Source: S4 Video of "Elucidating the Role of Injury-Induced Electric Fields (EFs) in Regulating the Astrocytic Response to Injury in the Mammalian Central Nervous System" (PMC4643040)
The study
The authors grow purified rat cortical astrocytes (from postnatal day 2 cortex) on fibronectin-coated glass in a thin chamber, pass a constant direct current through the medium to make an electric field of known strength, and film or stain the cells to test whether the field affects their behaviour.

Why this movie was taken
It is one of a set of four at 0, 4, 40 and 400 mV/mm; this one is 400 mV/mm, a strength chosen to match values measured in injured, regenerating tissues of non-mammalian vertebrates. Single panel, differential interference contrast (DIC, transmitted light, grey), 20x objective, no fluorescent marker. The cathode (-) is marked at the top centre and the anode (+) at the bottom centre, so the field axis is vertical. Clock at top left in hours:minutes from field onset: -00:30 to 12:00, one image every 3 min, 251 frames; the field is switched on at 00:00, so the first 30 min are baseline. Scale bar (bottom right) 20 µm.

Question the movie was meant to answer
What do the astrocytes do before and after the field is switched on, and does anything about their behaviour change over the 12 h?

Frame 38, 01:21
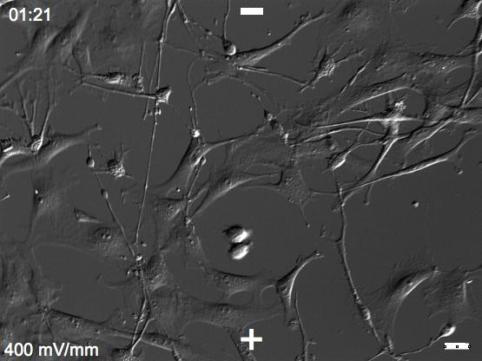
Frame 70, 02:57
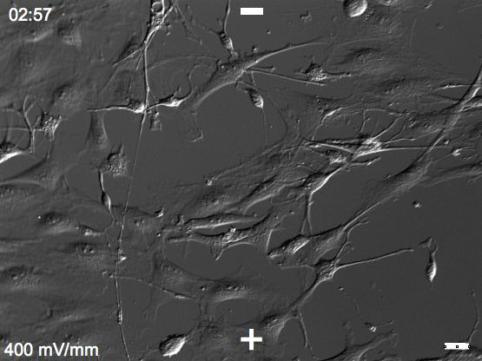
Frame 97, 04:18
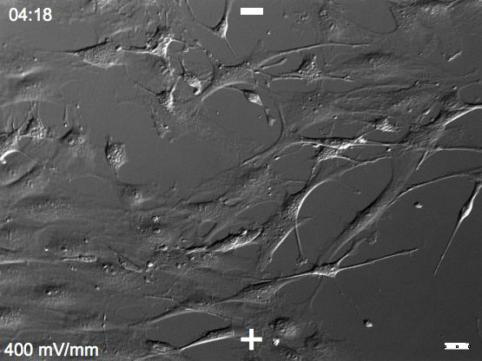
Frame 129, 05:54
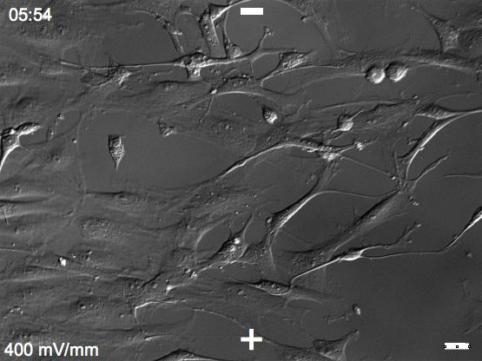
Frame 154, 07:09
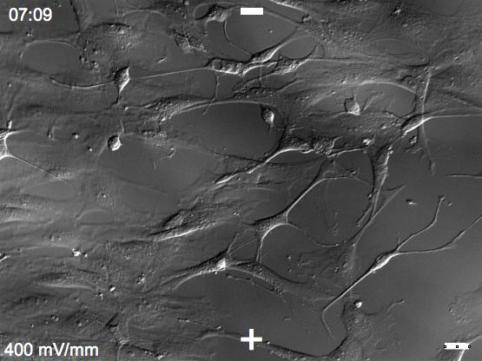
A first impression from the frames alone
Flat astrocytes migrate broadside: long axes lie across the field while the sheet travels along it toward the anode. Seen: after switch-on, flat cells shift toward the anode at about 4-8 µm/h until 12:00, while their bodies and ridges become mainly transverse. Debris on bare glass stays put, so stage drift does not explain it. Known: elongated cells usually travel along their long axis. Inference: the anode-facing long side becomes the front, or the cathode-facing side holds on less, so polarity of movement is uncoupled from polarity of shape.

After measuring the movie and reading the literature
Crosswise astrocytes drift to anode, mostly obliquely
In one film of astrocytes in a strong electric field, the cells turned crosswise and drifted as a sheet toward the positive side, but they also slid along their own length, so broadside motion holds only as an average and not for most tracked points.

The test that the broadside claim most needs, velocity against cell axis, came out against it. In the 400 mV/mm film, after alignment, 78 of 218 tracked points on transverse structure moved more along the field than across it, and 53 went nearly straight to the anode. Across all 330 oriented points, motion across the local axis was 46%, while shuffling the axes among points gave 50% (47-54). Broadside motion is therefore not favoured over chance pairing. 

The two ingredients are nevertheless real. Glass marks hold still within about 1-3 px over hours, while 185 of the 218 points go anodal and the field as a whole shifts about 69 px in 12 h, roughly 5 µm/h. Transverse order climbs from about zero to 0.54-0.65, and does so in none of the three weaker-field movies. Eight hand-checked tracks all go anodal, with sideways displacements from -78 to +95 px; two of eight are clearly broadside, one of them a single small spot. 

The likeliest account is two responses that add: a quick anodal bias and a slower turning of the axis, with ordinary sliding along the axis continuing. Drift is under way in the first hour, before any order, and motion is most field-directed then. The 40 mV/mm film drifts to the anode with no rise in order. Several results weigh against a neat story. Direction order at 40 mV/mm changes the opposite way without alignment; its strict broadside share (25 of 101) equals that at 400; an early 0 mV/mm window gives 6 of 26; and sideways motion at 400 has a net +4.4 px/h. Stage drift in the 40 mV/mm film was not measured. Points include particles, and ridge direction is only a proxy for cell shape. Which side of the cell leads, and by what adhesion or protrusion, is untested. 

The source paper plots both halves: paths (Fig 4), speed (Fig 5), direction with reversal (Fig 6), division axis (Fig 8) and perpendicular processes (Fig 9, S2 Fig). It does not, in the passages read, compare velocity with axis. The combination is known elsewhere: fibroblasts lie across the field and advance on a cell-long lamellipodium, with sideways and field-directed steps competing, and SaOS-2 cells lie across it and go to the anode. 

What remains is a single-movie astrocyte case of a known kind, broadside on average only. Interest is low.

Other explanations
(1) Broadside migration as the main mode, shape and polarity uncoupled. For: strict anodal broadside 53/218 against 2/59 (0 mV/mm) and 5/63 (4 mV/mm) at frames 71-231; nucleus A. Against: 78/218 only move mainly along the field; shuffled-axis test gives no excess; 40 mV/mm gives the same strict fraction (25/101) without a rise in order, and the 0 mV/mm early window 6/26, so the excess reflects anodal drift rather than alignment. Likelihood 0.12 as main mode; it does occur in some cells. 
(2) Stage drift. Against: glass marks. <0.02. 
(3) Passive transport by flow, electro-osmosis or neighbours. For: cells move as a sheet. Against: glass-attached marks stay, sideways directions differ, direction takes about 2 h to re-establish after reversal (source). Coupling between neighbours is not excluded. 0.12. 
(4) Aperture effect of transverse ridges: explains part of the broadside impression, but point tracks still drift anodally. As the whole story 0.03.

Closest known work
Nearest: PMC3608730 (opened in part): 3T3 fibroblasts orient at 71-80 degrees to the field, form a lamellipodium along the whole cell length facing the cathode and migrate to the cathode; sideways steps exceed field-directed ones at 2.2 V/cm, the reverse at 5.5 V/cm. Same: transverse cells moving along the field, two competing components. Differs: isolated fibroblasts, cathode. 
PMC2702840 (opened in part): SaOS-2 cells elongate perpendicular and protrude and move to the anode at 5 V/cm. Same: perpendicular and anodal. Differs: cell type. 
PMC12193095 (opened in part): states that many galvanotaxing cells lie perpendicular and models groups of them; theory. 
PMC4643040 (source, opened): both halves in astrocytes. 
Left as new: only the velocity-to-axis split and its timing in an astrocyte sheet, from one movie. From memory, unchecked: Cooper and Keller 1984, neural crest.

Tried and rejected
Whole-field phase correlation as evidence of broadside motion: transverse ridges hide sideways sliding. Automatic search for fixed marks: picked cell features too and could see only 5 px, so hand-chosen glass marks were used. No continuous glass mark was measured in the 40 mV/mm movie (viewed again), so its drift is not corrected. Comparison with 0/4 mV/mm as proof of broadside motion: rejected after the shuffled-axis test and the 40 mV/mm count. Hand seeds #6, 7, 9, 12, 14, 18, 19 were dropped as unclear, short or duplicate. Could not be run: 400 mV/mm replicate, molecular markers of the two long sides, whole-cell outlines in the crowded sheet.

